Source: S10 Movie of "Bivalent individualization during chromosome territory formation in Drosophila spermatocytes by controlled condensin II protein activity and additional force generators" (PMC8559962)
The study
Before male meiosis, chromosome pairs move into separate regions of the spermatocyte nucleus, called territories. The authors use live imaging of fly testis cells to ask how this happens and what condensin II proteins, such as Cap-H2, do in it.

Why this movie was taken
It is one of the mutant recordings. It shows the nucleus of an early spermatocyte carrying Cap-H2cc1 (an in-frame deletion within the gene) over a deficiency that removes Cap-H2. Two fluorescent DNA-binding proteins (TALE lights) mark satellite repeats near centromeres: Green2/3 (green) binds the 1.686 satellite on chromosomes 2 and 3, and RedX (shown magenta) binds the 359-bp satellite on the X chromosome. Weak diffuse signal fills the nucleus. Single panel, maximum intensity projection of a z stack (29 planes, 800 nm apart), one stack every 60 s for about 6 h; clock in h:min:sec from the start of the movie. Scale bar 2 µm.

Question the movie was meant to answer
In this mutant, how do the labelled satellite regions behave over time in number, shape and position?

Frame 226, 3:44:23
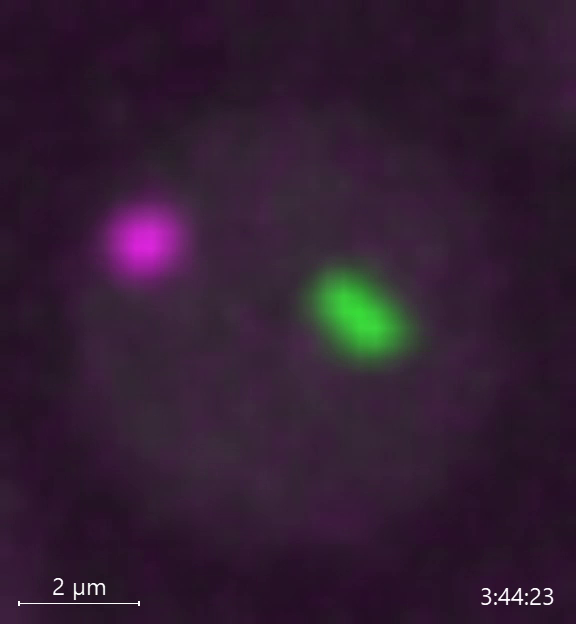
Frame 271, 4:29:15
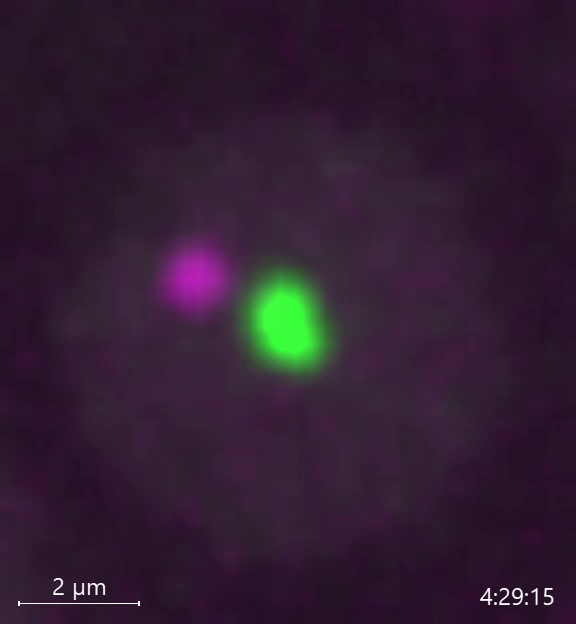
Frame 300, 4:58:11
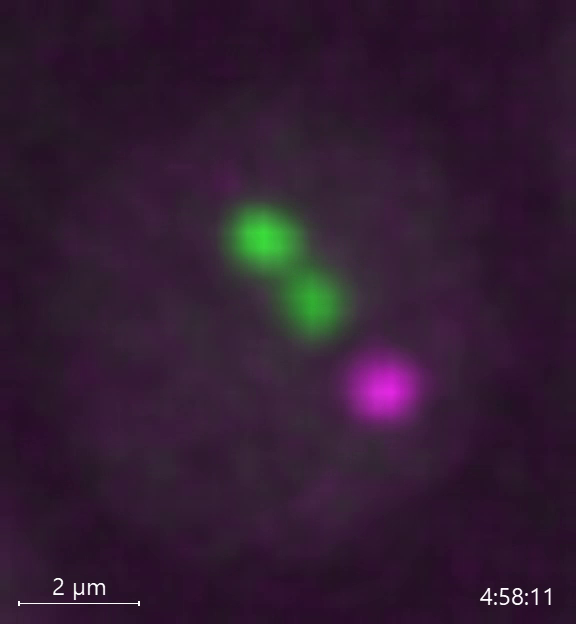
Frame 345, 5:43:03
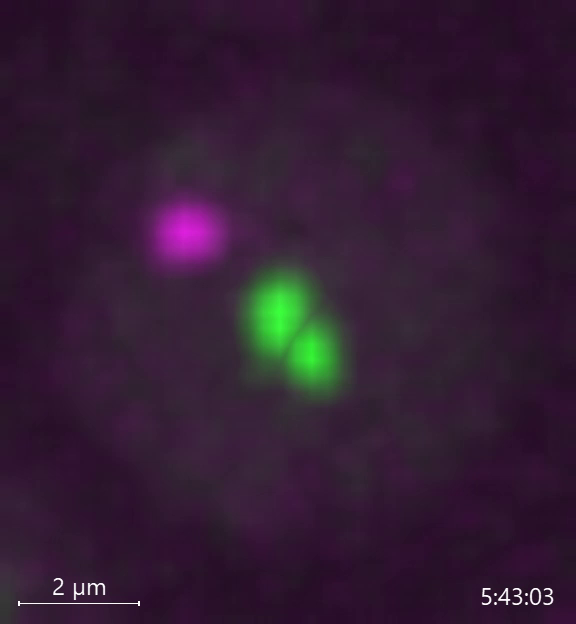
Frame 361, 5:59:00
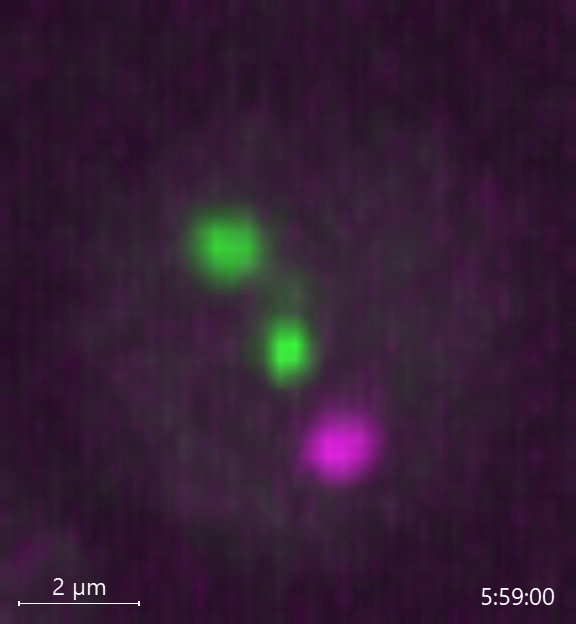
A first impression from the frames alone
A slack, bowed thread of 1.686 chromatin links the parted autosomal foci, which can part by up to about 2 µm and still come back. Frames: at 5:38:04 the faint signal between the foci runs well to the side of the straight line joining them, in a U shape. At 5:27:06 and 5:58:01-5:59:00 a strand again follows a curved path. At 5:43:03, with the foci almost touching, a faint wisp protrudes from the side of the pair, as folded-out tether would. Between these times the foci close to about 0.8-0.9 µm and reopen. Inference: the link has contour length to spare, so at these moments separation is not limited by a taut thread. Forces on the chromosomes reverse, and what is missing is cutting or reeling in of the link. This suggests condensin II loop formation, perhaps with topoisomerase II, normally shortens or resolves a slack entanglement instead of supplying the pull.

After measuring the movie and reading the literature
A sometimes curved satellite-DNA bridge joins two chromosomes
In one fly sperm-forming cell with weakened condensin II, two partly separated chromosome regions stay joined by a faint bridge that is curved in about a third of the measured frames, but the near-contacts seen afterwards are mostly an effect of viewing a tilted pair in a flat projection.

Tests that could not be run, or went against the claim, come first. Slack needs the 3D length of the link, the 3D gap and a measure of tension; only flat projections exist here. The claim that the foci return to 0.8-0.9 µm fails. They do so in projection, but the authors' plot of tracked spot distance for what appears to be this cell stays at about 1.6 µm or more after about 325 min and peaks near 3.3 µm (read by eye). Most of the closing is therefore the pair tilting along the viewing axis. Partial reversals, about 3.3 to 1.9 µm, remain.

What is seen: before male meiosis, the 1.686 satellite blocks of chromosomes 2 and 3 should part. In this one Cap-H2cc1 hemizygous cell they stay joined by faint signal. Among frames 325-361 with a projected gap of at least 1.3 µm, the link lies 0.30 µm or more off the straight line in 8 of 23, within 0.10 µm in 8 of 23, and between in 7. Earlier, in frames 298-324, it is 0 of 8. The eight frames form about five episodes. Synthetic straight bridges on the movie's own background gave such an offset in 0 of 2,700 runs, and bowed ones were recovered in 1,341 of 1,350. Noise is excluded; tails on foci, out-of-plane loci and motion during the stack were not modelled. Excess over the chord is only about 2-3 SD in four of the eight frames.

Other cells: the stronger mutant movie S9 has a lasting thick arc, 7 of 7 sampled late frames. Control S8's final bridge is near straight in 6 of 6 frames and is then lost, yet its dot bends earlier and its foci also part and close in projection. S8 Fig shows curved or branched signal in mutants and bent signal in wild type. Bending is therefore not a mutant signature. A thin bowed link between two foci was measured in 1 of 3 cells.

Cause is untested. A bent link may be slack, or loaded and pulled sideways. Nothing here tests reeling by condensin II or topoisomerase II.

The source reports stretching with connections still detectable, and bridged dots that re-associate, blamed on unresolved entanglement. Its model already joins condensin II with topoisomerase. Hughes 2009 describes heterochromatic threads between separating and rejoining chromosomes in oocytes. What is left as new is a small shape measurement in one cell.

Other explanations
1. Link under load, bent sideways by drag or by an unlabelled region attached to it (about 0.35; overlaps the best explanation, which does not decide tension). For: straight in 8 of 23 frames; branched signal in S8 Fig E (latrunculin row) shows side attachments are possible. Against: nothing direct.
2. Separate out-of-plane 1.686 locus or side tail of a focus (about 0.15). For: a third weak maximum in frame 340; a detached green speck in control S8; tailed foci in 328 and 351. Against: signal runs focus to focus in 329, 339, 360 and 361. Not covered by the null test.
3. Motion during the z-stack (about 0.1). For: pair axis turns 132 to 68 degrees from frame 328 to 332; stack time not stated in the passages read. Against: uniform drift keeps a line straight; the bow recurs a minute apart at similar angle (339-340, 360-361).
4. Noise around a straight bridge (below 0.02): 0 of 2,700.
5. For closing: tilt of the pair over true re-contact, about 0.85, from Fig 7F. Caveats: axial spot positions can exaggerate gaps, and the uneven time axis blocks frame-by-frame matching.

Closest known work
Nearest, opened: PMC8559962 (source). Same: bridged dots, reversal, failed disentangling, separate force; curved signal visible in its figures. Left as new: only the measurement that the link is bowed in 8 of 23 wide-gap late frames of this one cell.
PMC2615114 (Hughes 2009, opened by passages): heterochromatic threads join fly oocyte homologs that separate and rejoin; a thread following the spindle arc is noted. Differs: homologs, spindle, female prometaphase I.
PMC4207608 (opened by passages): Top2 knockdown blocks heterochromatin separation and gives stretched projections in oocytes. Differs: female meiosis, no condensin II test.
PMC9359577 (opened by passages): dispersive forces in spermatocytes; cites residual stretching; no slack analysis in the passages read.
PMC2562520 (opening only): condensin II mutants lack territories and have heterologous anaphase bridges.
PMC10435969, PMC8218814 (openings only): elastic tethers in crane-fly anaphase.

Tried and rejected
Minimum-cost path length fell at or below the chord in straight frames, so perpendicular mid-gap profiles were used. Arc tracing of single dots is insensitive below about 5%. S8 offsets near 1 µm after frame 175 are background without a ridge. Displayed green total varies from 6.7 to 12.6 units with saturation, so no mass-conservation test. Figure files were not available to scripts, so Fig 7F was read by eye. Withdrawn: treating the bow as specific to the mutant, after S8 Fig D. Frames 325 and 355 were added to the bowed set after applying one cutoff to all frames.

